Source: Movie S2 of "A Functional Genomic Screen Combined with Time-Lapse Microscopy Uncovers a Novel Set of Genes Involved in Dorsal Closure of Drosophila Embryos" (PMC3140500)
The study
The authors inject early Drosophila embryos with double-stranded RNA (dsRNA) to silence genes one at a time, then film dorsal closure live. In this process two epithelial sheets move towards the dorsal midline over the dorsal opening, which is occupied by a tissue called the amnioserosa.

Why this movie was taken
It sets embryos from the RNAi screen beside a wild-type embryo. All express the ZCL0423 EGFP protein trap, shown in grey, which marks the leading edge of the first row of cells in the migrating sheets. Seven panels are stacked and labelled, top to bottom: wild type, then dsRNA against cno (canoe), shg (shotgun), scb (scab), N (Notch), bx42 and CG6700. The matching figure shows dorsal views with anterior to the left; the movie caption does not restate this. The printed clock runs from 0 to 236 min over 119 frames, so about 2 min per frame. The caption gives a 50 µm scale bar, which is not visible in the first and last frames.

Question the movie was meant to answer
How do the leading edges and the dorsal opening behave over time in each dsRNA-injected embryo, compared with wild type?

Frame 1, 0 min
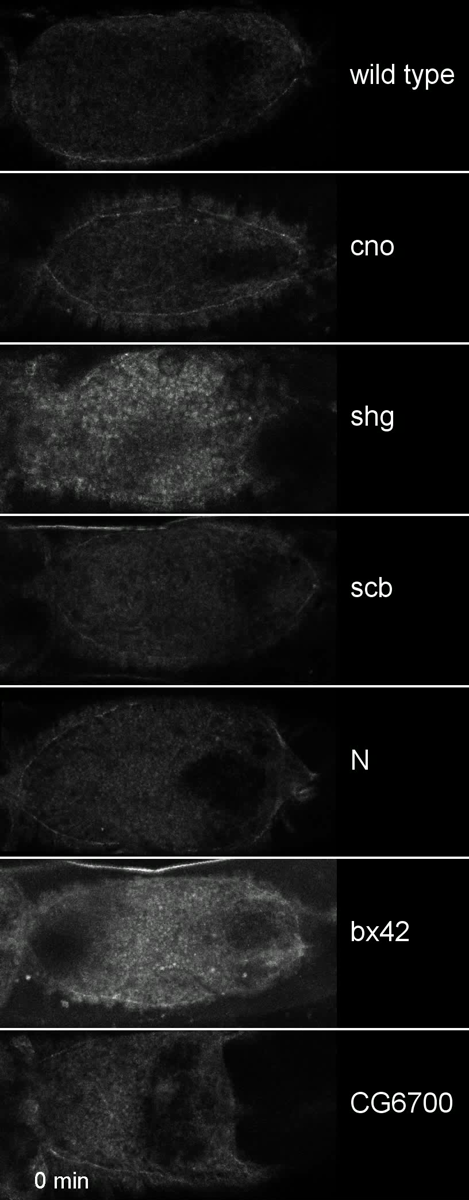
Dorsal closure seals the gap left on the embryo's back after germ-band retraction. From other work, amnioserosa cells constrict their apices and eventually ingress, an actomyosin cable tightens along the first epithelial row, and filopodia zip the two sheets together from the corners (canthi). Cadherin junctions and integrin adhesion carry these forces between cells and tissues.

The knockdowns probe different parts of this machine: shg encodes E-cadherin, cno the afadin-like junction-actin linker, and scb an alpha-integrin. Notch and Bx42, a nuclear cofactor linked to Notch signalling, probably act through cell fate and gene expression. CG6700's role is the open question.

All seven embryos still have a broad dorsal opening. In wild type, ZCL0423 faintly outlines a wide ellipse that tapers posteriorly, so zippering has far to go. The cno embryo already has a smooth, nearly continuous leading edge around a narrower eye, so its first row is organised at this point. The scb and N openings are also broad, with N signal strongest at the posterior canthus. In bx42 a beaded edge shows mainly along one flank; shg has grainy signal without a clear margin, and CG6700 ends bluntly at the posterior. Starting stage, tilt or focus could explain these differences, so only later movement can reveal defects.

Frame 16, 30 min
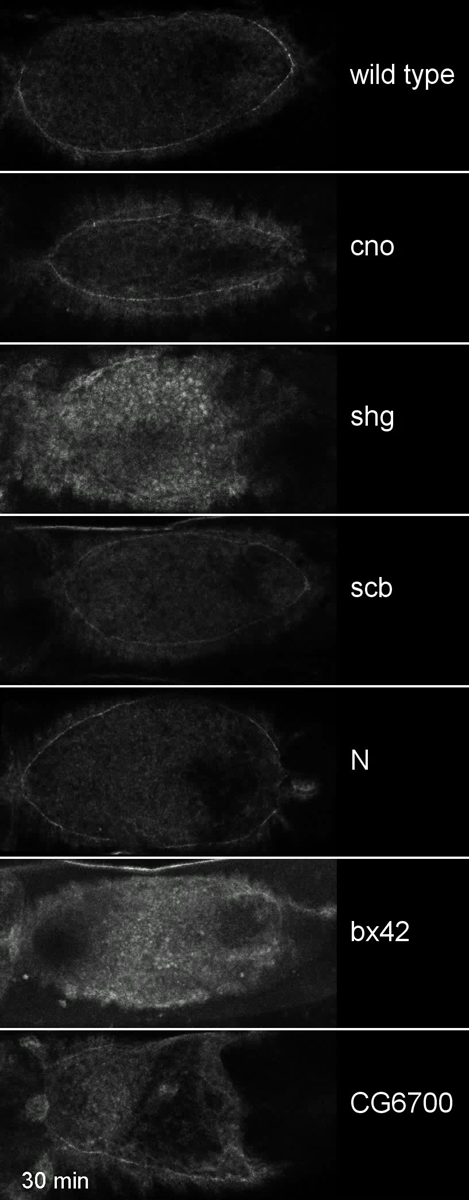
The wild-type first row is consolidating its leading edge: ZCL0423 now traces a nearly complete, smooth ellipse, brightest at the posterior canthus, while the opening narrows only slightly. A smooth contour fits an actomyosin cable under tension, although tissue coming into focus could also sharpen the line. The scb edge likewise becomes traceable, so integrin knockdown has not prevented its assembly here.

The cno opening narrows more clearly, by about a fifth, its flanks approaching while the canthi barely move. This suggests sheet advance, probably with amnioserosa contraction, more than zippering; its posterior margin looks irregular. In N, the posterior flanks and amnioserosa draw away from the bright knot behind them and stay joined to it only by thin strands, so tension is probably loading a weak posterior attachment.

In shg, a line of marker emerges along one flank, so some edge organisation exists despite E-cadherin knockdown. The bx42 opening barely changes. In CG6700, both flanks carry a marked edge that leads forward from a blunt posterior border. The dark posterior region of its amnioserosa sharpens, but wild type, scb and N have a similar region, so it probably marks less signal beneath an intact sheet, not a hole.

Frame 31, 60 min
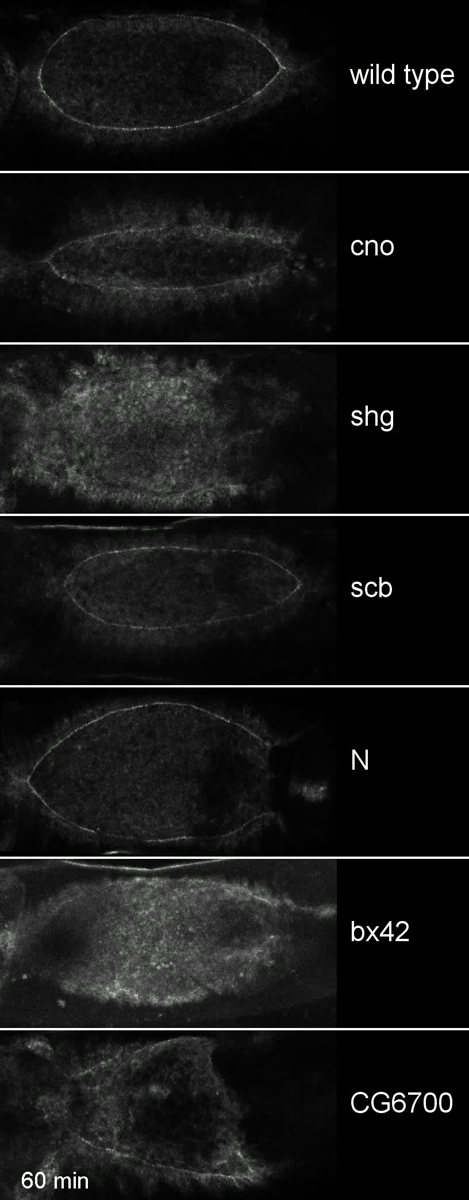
The wild-type sheets are now closing the opening in both directions: the flanks approach and the ellipse shortens, mostly at its anterior end, while ZCL0423 sharpens into an unbroken outline. This fits amnioserosa contraction plus cable tension, with zippering probably starting at the canthi.

The cno and scb openings narrow by roughly 30% with little shortening, so flank advance still outpaces zippering. Neither knockdown has blocked that advance, though residual protein could explain it. In N, the last strands to the posterior knot give way between about 36 and 38 min: one flank's tip springs outward and a dark gap opens behind a straight posterior border of amnioserosa. The embryo therefore loses its posterior canthus by sudden detachment, while its flanks meet at a sharp anterior canthus.

In shg, the marker line along one flank vanishes between 36 and 40 min, leaving a ragged margin of clumped cells, so the edge organisation I noted was transient. Failing cadherin adhesion is a likely cause, though the edge may have left focus. In CG6700, both marked flanks brighten and converge anteriorly without meeting, so its sheets can still be drawn together there. The bx42 opening barely changes.

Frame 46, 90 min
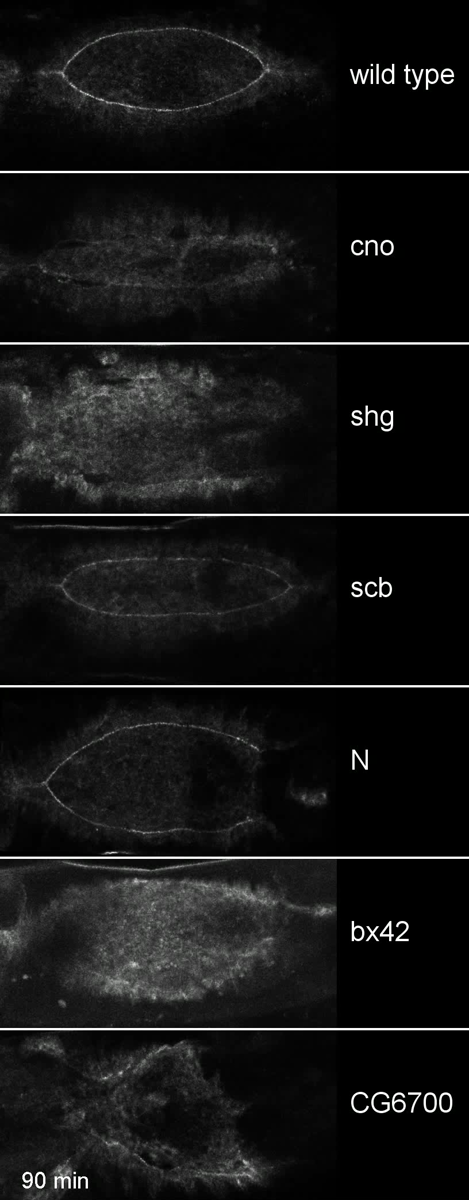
The wild-type embryo is now zippering from both ends: its canthi move inward, the anterior one somewhat faster, the once-rounded anterior end sharpens to a point, and the opening loses about a sixth of its length and nearly a third of its width. Flank advance and seam formation are therefore coupled.

The scb opening narrows by about 30% but hardly shortens, so zippering lags behind flank advance. The N sheets now narrow by about a fifth, and the anterior canthus advances, but the posterior end stays blunt and open, confining the defect to that end so far.

In shg, dark slits open along one flank from about 64 min and the other by about 84 min, leaving rounded cells outside them. This probably means epidermis and amnioserosa are separating under tension as E-cadherin junctions fail. Smaller slits open in cno, along one anterior flank from about 72 min and the other by about 88 min, while its edge dims and grows irregular, consistent with weakened junction-actin coupling.

In CG6700, the anterior ends of the flanks approach to less than half their starting separation by about 82 min, but a slit opens midway along one flank between the marked edge and the amnioserosa. Convergence and detachment thus proceed together. The bx42 opening barely changes.

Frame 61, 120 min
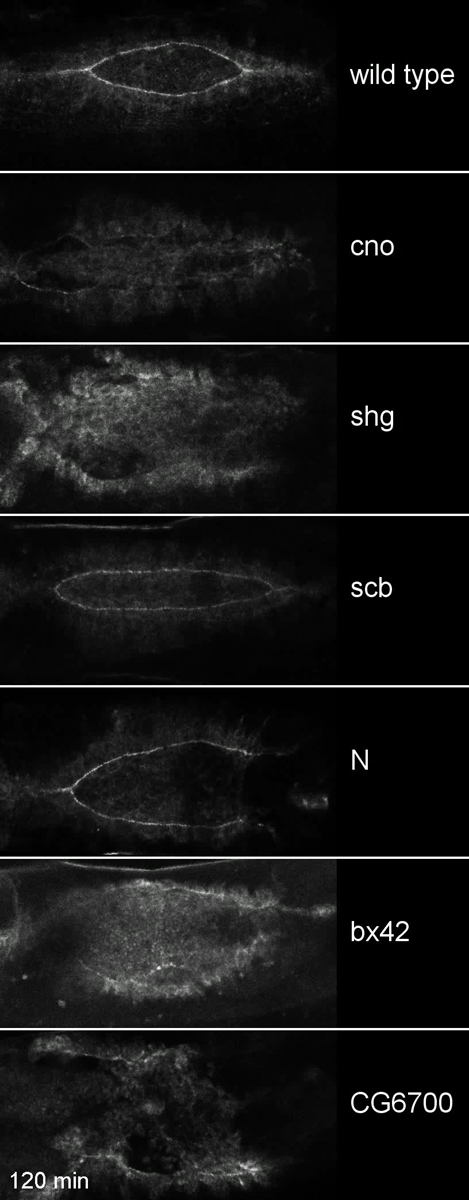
Wild-type closure stays coupled: both canthi advance, the anterior one slightly faster, as the opening loses about a quarter of its length and over a third of its width while ZCL0423 stays continuous. In scb, the flanks approach by nearly a third but length barely falls. The posterior canthus advances a little, while the anterior one rounds and slips slightly outward, suggesting that integrin loss weakens seam formation or its anchorage there.

In shg, the slit along one anterior flank grows slowly, then widens abruptly between 110 and 116 min as the amnioserosal edge draws away, consistent with tension tearing weakly adherent cells. The cno edge gives way anteriorly on both sides, its rounded margin and canthus moving outward and leaving dark gaps beside the amnioserosa; the opening is now failing, not closing.

N continues anterior zippering and narrows by about a fifth, but its posterior end remains open with frayed flanks. In CG6700, the anterior flanks stop converging and spring apart from about 90–98 min. A transverse band of amnioserosa is stretched between them at 98–110 min and breaks by about 118 min, while the flank slit opens into a hole containing rounded cells. The bx42 opening narrows slowly and has lost only about 13% of its starting width.

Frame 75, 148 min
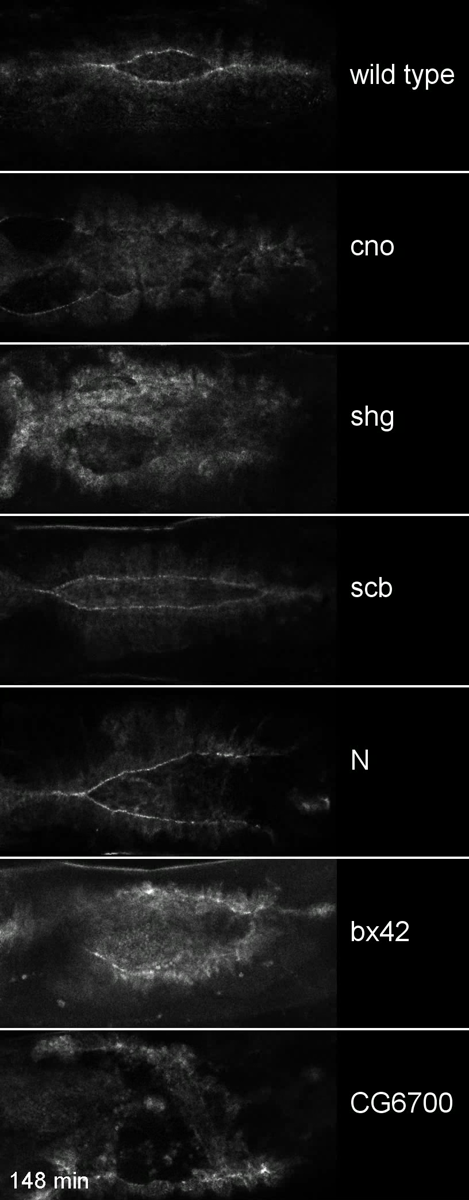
Wild-type closure continues at both ends: the opening loses about a third of its length and 40% of its width, leaving a small ZCL0423-outlined eye. In scb, the anterior canthus resharpens to a point and the posterior one advances slightly, so the sheets can still meet at both ends; zippering nevertheless lags.

In cno, the gaps on both sides of the anterior amnioserosa widen, while the marked epidermal margin bows outward. Further back, one flank breaks into scallops with small slits beside them. Continuous marker along the retreating margin suggests the epidermis-amnioserosa attachment fails before the first row does. At the posterior end, bright edges draw together into a branched knot from about 130 min, probably a short local seam.

In shg, the large hole grows and the slit along the opposite flank widens into a second from about 124–130 min. The amnioserosa between them gathers into bright, lengthwise ridges, probably recoiling or folding as lateral attachments fail. The CG6700 hole also enlarges, leaving an arched tissue band and rounded cells.

N zippers anteriorly into a V but stays open behind. The bx42 opening now narrows faster, by about a fifth, and its posterior end draws in, suggesting delay rather than complete arrest.

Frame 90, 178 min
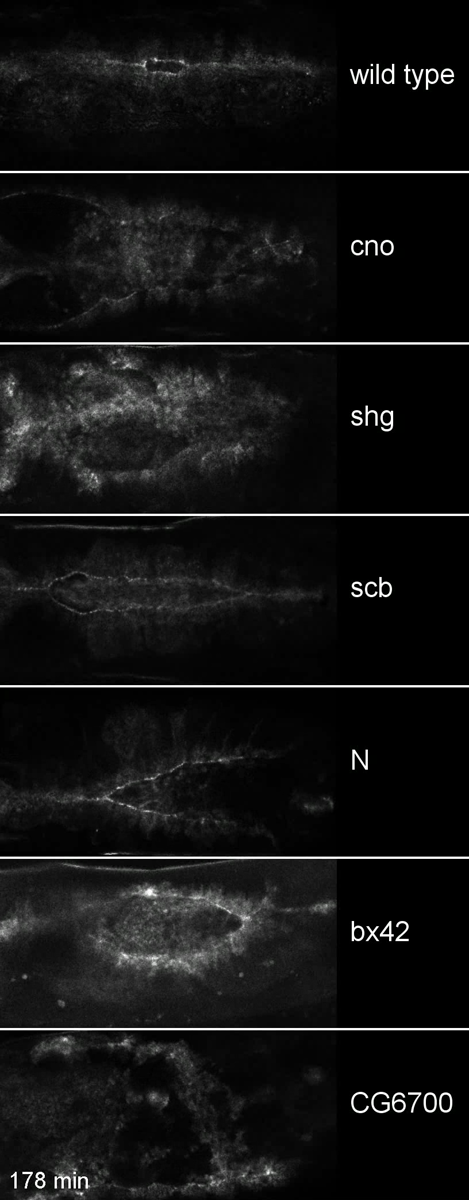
The wild-type sheets are in the final phase of zippering: the eye loses over half its length and width, leaving a tiny slit between long seams. Advance from both canthi now dominates, with little amnioserosa left exposed.

In scb, the flanks keep converging and the posterior canthus advances, but from about 156 min the edge just behind the anterior canthus balloons outward, with dark gaps opening between it and the amnioserosa. The first row stays continuous, so integrin loss probably weakens its attachment to the amnioserosa rather than the cable itself. In beta-integrin (mys) mutants, too, the amnioserosa detaches while the leading-edge actin cable persists (PMC10803605).

The bx42 opening narrows by about a fifth and its posterior canthus sharpens, supporting delay. A rounded granular mass becomes distinct inside, perhaps compacting amnioserosa or underlying yolk.

N zippers anteriorly but remains open behind, and the marker along one flank begins to fragment. In cno, the anterior gaps widen, leaving a narrow amnioserosal stalk, and a posterior slit lengthens. The shg hole extends posteriorly; CG6700 stays torn, with no sign of resealing.

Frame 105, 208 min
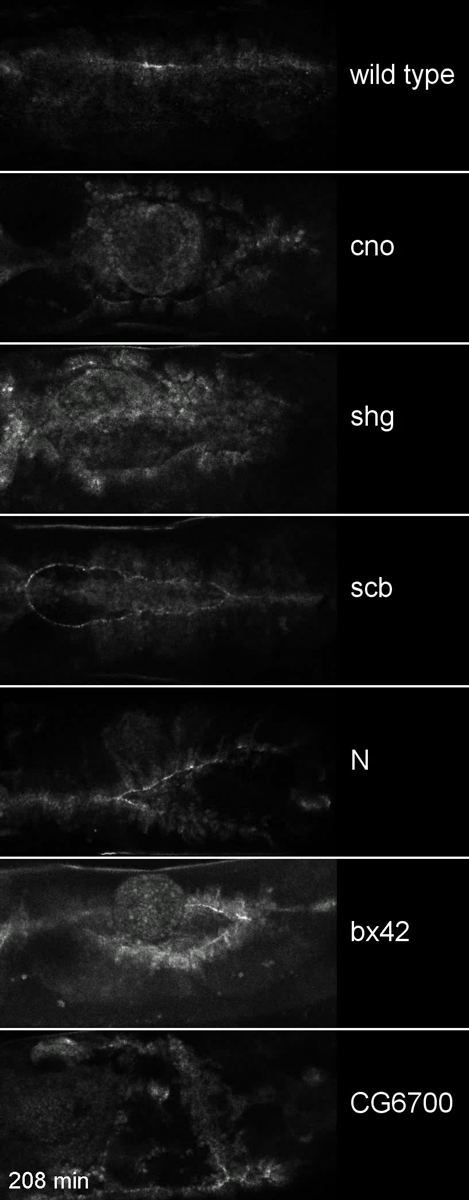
The wild-type sheets finish closing: the last slit disappears between about 192 and 198 min, leaving a continuous midline seam with ZCL0423 brightest where the final cells met. Any remaining amnioserosa is now covered.

In bx42, the rounded mass pushes out abruptly between 188 and 190 min, covering part of one epidermal flank within a single frame, then swells into a sphere by about 206 min. That makes simple compaction of the amnioserosa unlikely; probably gut or yolk is herniating through a weakened amnioserosa. In JNK-pathway (hep) mutants, gut is likewise extruded once epidermis and amnioserosa separate (PMC10803605). A similar sphere emerges in cno from about 190 min, filling the space between its scalloped flanks, while one posterior flank peels away from the knot there. A smaller dome swells in one shg hole. Internal pressure is a plausible driver, since the sheets no longer contain it.

In scb, the anterior balloon widens and its canthus retreats, unzipping seam already made, even as the posterior canthus advances. The first row stays continuous, so the seam is failing too, not just its amnioserosa attachment.

N zippers slightly further anteriorly, but one flank's marker line keeps fragmenting. CG6700 stays torn.

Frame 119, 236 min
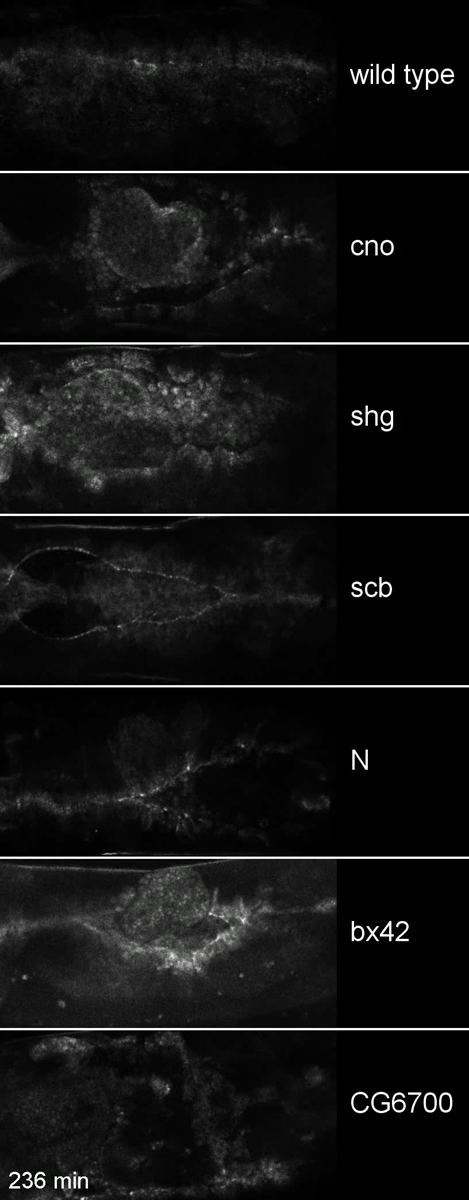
The wild-type seam holds while ZCL0423 dims by about a third where the last cells met. Leading-edge specialisation may be relaxing, but several panels fade over the movie, so bleaching and depth changes could contribute.

The cno mass indents from about 210 min into a heart shape and shifts toward one flank, opening a gap beside the other; the bx42 mass also grows irregular and spills further over its flank. In normal embryos the midgut encloses yolk and makes its first constriction at stage 15 (PMC9275821), so these masses may be midgut continuing morphogenesis without dorsal cover, rather than free yolk. In shg, the dome spreads and granular material fills the opposite hole.

The scb failure now spreads posteriorly: the flanks move apart, the anterior canthus no longer holds together, and posterior zippering stalls. Large gaps flank a narrow amnioserosal remnant, yet most of the first row stays continuous, supporting attachment failure over cable loss.

N zippers slightly further anteriorly but remains open behind. CG6700 stays torn and dims, its molecular role unresolved. Only wild type closes.

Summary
Dorsal closure joins two epithelial sheets over the amnioserosa. From other work, amnioserosa contraction and a leading-edge actomyosin cable draw the sheets together, filopodia zip them from the canthi, and adhesion transmits the force. In wild type, ZCL0423 outlines a smooth ellipse by 30–60 min. The flanks and both canthi then advance together, leaving a slit at 178 min that closes between about 192 and 198 min.

The knockdown embryos fail in different ways. In cno and scb, early narrowing is followed by anterior detachment, from about 72 and 156 min respectively. In shg, slits open along the flanks from about 64 min and enlarge abruptly at 110–116 min. N tears free posteriorly at about 36–38 min, then zips anteriorly but never closes behind. The bx42 opening narrows slowly and late, then a rounded mass breaks out at 188–190 min. The CG6700 flanks converge anteriorly until about 82–90 min, then spring apart as a flank slit becomes a hole. These patterns suggest that closure needs attachments that hold throughout, as well as a pulling force.

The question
The movie answers this clearly for visible behaviour and only partly for cause. Only wild type closes (0, 60, 120, 178 and 236 min). The cno edge begins smooth, then retreats and scallops (60, 120, 178 min). The shg edge stays ragged beside tearing tissue (120, 178 min). The scb edge stays largely continuous but balloons and unzips anteriorly (178, 236 min). N forms a V open behind (120–236 min). The bx42 opening narrows late, then a mass protrudes (178, 208, 236 min). CG6700 has two marked, converging flanks at 60–90 min but is torn by 120 min. Its dark posterior region is not the tear, because wild type, scb and N have one too. One embryo per gene, unequal starting stages and focus, and no injection control or knockdown measurement prevent firm attribution to each gene.

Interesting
1. The scb canthi behave oppositely: from about 178 to 208 min the posterior one advances while the anterior seam opens, with the first row intact. Integrin may be needed to hold the amnioserosa to the epidermis and stabilise the seam more than to build the cable, as in mys mutants, which keep the cable while the amnioserosa detaches (PMC10803605). Confidence is moderate. Imaging integrin, myosin and membranes, with tissue-specific rescue and laser cuts, would test this.

2. Anterior zippering in N proceeds after the posterior canthus is lost, so the two ends may work independently. Confidence is moderate for independence but low for a Notch-specific cause, because incomplete germ-band retraction or injection damage could also have weakened the posterior attachment that gives way. Earlier filming, control dsRNA and injection at another site would separate these.

3. Rounded masses emerge in cno and bx42 at nearly the same clock time, about 190 min, and the cno mass becomes heart-shaped from about 210 min. They may be midgut continuing morphogenesis after its dorsal cover fails. Confidence is moderate for cno and low for bx42, and the shared time means little because starting stages may differ. A midgut marker with deep imaging would identify them, and an amnioserosa marker would show whether the cover ruptures first.

